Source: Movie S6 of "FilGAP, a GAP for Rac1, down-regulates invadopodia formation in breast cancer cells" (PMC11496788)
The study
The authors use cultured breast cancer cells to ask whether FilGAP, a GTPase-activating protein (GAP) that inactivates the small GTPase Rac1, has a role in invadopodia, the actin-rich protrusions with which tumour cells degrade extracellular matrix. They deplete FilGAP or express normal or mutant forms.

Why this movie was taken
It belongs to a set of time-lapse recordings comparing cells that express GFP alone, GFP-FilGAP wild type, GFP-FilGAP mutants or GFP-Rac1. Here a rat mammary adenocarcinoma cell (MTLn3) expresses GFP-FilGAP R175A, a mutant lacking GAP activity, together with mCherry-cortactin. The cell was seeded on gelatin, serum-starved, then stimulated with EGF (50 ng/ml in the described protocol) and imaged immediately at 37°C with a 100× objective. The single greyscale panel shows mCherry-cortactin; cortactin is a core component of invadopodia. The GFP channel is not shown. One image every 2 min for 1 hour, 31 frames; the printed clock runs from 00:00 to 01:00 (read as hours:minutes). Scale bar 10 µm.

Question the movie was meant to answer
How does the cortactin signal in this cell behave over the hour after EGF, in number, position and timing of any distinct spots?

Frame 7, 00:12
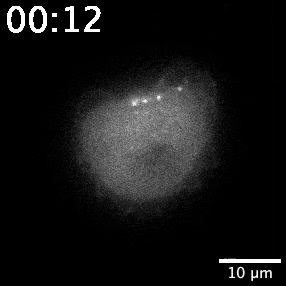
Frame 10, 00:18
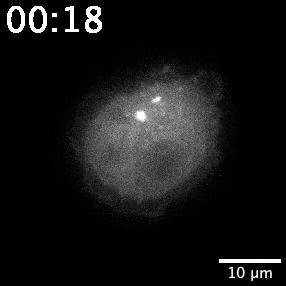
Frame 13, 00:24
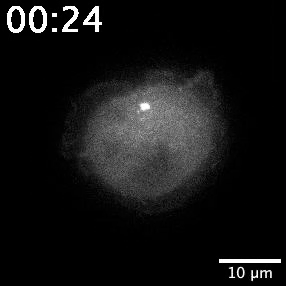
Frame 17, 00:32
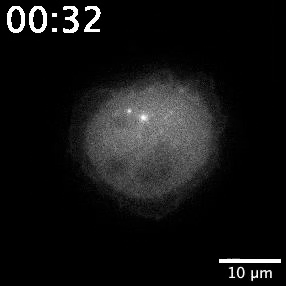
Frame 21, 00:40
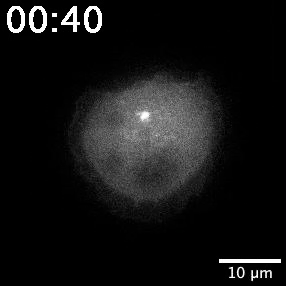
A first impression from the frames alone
The survivor anchors where cortactin had already gathered and been lost. Seen: a small inner cortactin patch is present at 00:08 and 00:10, about 2.5 µm inward of the row. The inner site builds within about 1 µm of that place from 00:14, peaks at 00:18 and is nearly gone by 00:24. The swollen patch at 00:26 moves into the same area, and from about 00:30 to 01:00 the surviving spot stays within roughly 1 µm of it. The notes link the survivor to the inner site, but not to the patches at 00:08–00:10. Inference: a fixed cue such as an adhesion, a ventral lipid domain or a local matrix feature may keep recruiting Arp2/3 and cortactin, so the place outlasts any one actin structure. The alternative is coincidence within a small active region, or a juxtanuclear compartment where actin-coated vesicles collect.

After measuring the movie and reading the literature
Lasting cortactin spot overlaps earlier spots, perhaps by chance
In one cancer cell, the single cortactin spot that lasted to the end of the hour sat within about half a micrometre of an earlier short-lived patch, but the early spots were so crowded, and the gaps so short, that this does not show that the place itself was marked.

First, what could not be tested: no marker of a lasting place, no gelatin channel, no z-stack and no second R175A cell exist, so cause is untested. The one test of the claim that could be run, strict re-emergence, came out against it at this site: none of this movie's events falls there.

After EGF this cell makes a short row of cortactin spots at the edge of its thick body, loses most of them, and keeps one bright spot for the second half hour. The first reader proposed that the survivor sits where cortactin had earlier gathered and been lost.

The positions largely hold, in one cell. The survivor is nearly immobile from 30 to 60 min, never more than 0.41 µm from its mean. At 8 and 10 min patches well above noise lie 0.51 µm from that place. The later inner site starts 1.4 µm away at 14 min, approaches to about 0.5 µm by 20 min and is almost gone by 24 min. A peripheral spot that barely shifts argues against large stage drift.

'Gathered and been lost' is weaker. Other early patches lay 1.7-2.0 µm away. The exact place is at noise level at 12, 14 and 24 min, but weak signal persists nearby in each frame. At one image every 2 min, a vacated place cannot be separated from a dim, shifting structure. The survivor also has a visible source: the outer row spot travels inward from 18 to 24 min and joins a cluster at 26 min beside the inner remnant. Merger is inferred, but needs no marked place.

Coincidence is realistic. Detections from 2-10 or 2-24 min bring 28-40% of the inner zone within 1 µm; at half a micrometre, 7-16%, suggestive but chosen after the fact.

Do spots return to emptied places in general? Strictly, 18 of 58 events over six movies did, against 5.8 expected; 13 of the 18 come from GFP-Rac1 and knockdown #3, none from knockdown #1 or R39C. A looser test did not find those two cells significant against local jitter, and loss of focus could imitate return. A Rac1-cell spot does vanish and come back.

The paper marks early inner patches as new invadopodia in Fig. 4F, only to 10 min; I found nothing there on returns. Anchoring of precursors by TKS5 is established; podosome re-emergence at MT1-MMP islets is known to me only by title.

Verdict: the overlap is real, the fixed-cue reading is untested, and crowded turnover with a merging spot is likeliest.

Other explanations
(1) A lasting local cue (adhesion, PI(3,4)P2/Tks5 patch, MT1-MMP or matrix feature) that outlives the actin core: about 20% here. Its decisive tests could not be run: no marker, gelatin or z channel exists. FOR: 0.51 µm overlap; final spot immobile; strict re-emergence over six movies is 18 of 58 events vs 5.8 under local jitter at 1 µm, and 13 of 70 vs 5.0 at 0.7 µm, neither reached in 400 null runs. AGAINST: 13 of the 18 come from two cells (S7, S3), zero in S2 and S8; none at the reported site; the jitter null does not respect the fine shape of the active zone; events are not all independent (three in one S4 frame); focus loss or dimming imitates re-emergence.
(2) One continuous structure dipping below detection or out of focus: about 10%. FOR: weak signal nearby at 12, 14 and 24 min. AGAINST: patch positions change by 1 µm or more, and the row stays visible at 12-14 min while the inner patch is gone, arguing against whole-field defocus.
(3) Juxtanuclear or endosomal actin-coated vesicles gathering inward: about 10%. FOR: the spot moves about 2.4 µm toward the cell interior in about 6 min. AGAINST: long immobility afterwards; the paper shows MTLn3 cortactin spots at the ventral surface in fixed cells (Fig. 4A,B). No z-stack of this cell, so not excluded.
(4) Stage drift, splice or scaling artefact: under 3%; the reference spot hardly moves and all frames differ.

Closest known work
Nearest paper opened: PMC5388532: Tks5-GFP invadopodia lifetime 16.7 vs 65.9 min in p27+/+ vs p27-/- cells, with Rac1/PAK1-driven disassembly. Same: short and long-lived structures. Differs: no analysis of place in the passages read.
PMC7593604 (opened), review: TKS5 anchors precursors to PI(3,4)P2; invadopodia form preferentially under the nucleus. Same: anchoring as an explanation for a lasting spot. Differs: no re-use of a place in passages read.
PMC4103095 (opened): automated tracking of puncta lifetime and edge distance; no re-use analysis in passages read.
PMC3157727 (opened): lipid rafts and phosphoinositides as possible platforms at invadopodia sites.
PMC8130409 (opened): cites the nearest idea by title.
Not opened: PMC4828691 (El Azzouzi, Wiesner, Linder 2016, 'MT1-MMP islets act as memory devices for podosome reemergence'; unavailable), the same idea in podosomes, known here by title only; PMC3882144 (Sharma 2013, 'Tks5 and SHIP2 regulate invadopodium maturation, but not initiation, in breast carcinoma cells'; unavailable).
What would be left as new: only whether EGF-induced MTLn3 cortactin spots return to emptied places, which is not established here.

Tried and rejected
First re-use test was not relied on: births were judged against thresholded detections only, so dim flickering spots can count as re-use. It gave main 5 of 10 (local null 1.5), S4 5 of 15 (p=0.035), S7 6 of 22 (p=0.07), S3 9 of 26 (p=0.135), S2 1 of 4, S8 0 of 9. S3 and S7 are thus not significant against local jitter in that version but are in the stricter one, so the cross-movie result depends on the definition. The stricter test gives main 2 of 5 at 1 µm and 1 of 7 at 0.7 µm, none at the reported site.
Nuclear registration was dropped because the centroid is too noisy. Whole-field defocus is not favoured for the gaps. In S7 a bright edge spot is visible at frame 14, absent at 16 and back at nearly the same place at 18: a visible positive case, though focus loss is not excluded.
Tests needed but not possible: marker (Tks5, PI(3,4)P2, integrin, MT1-MMP), gelatin channel, z-stack, faster sampling, other R175A cells.

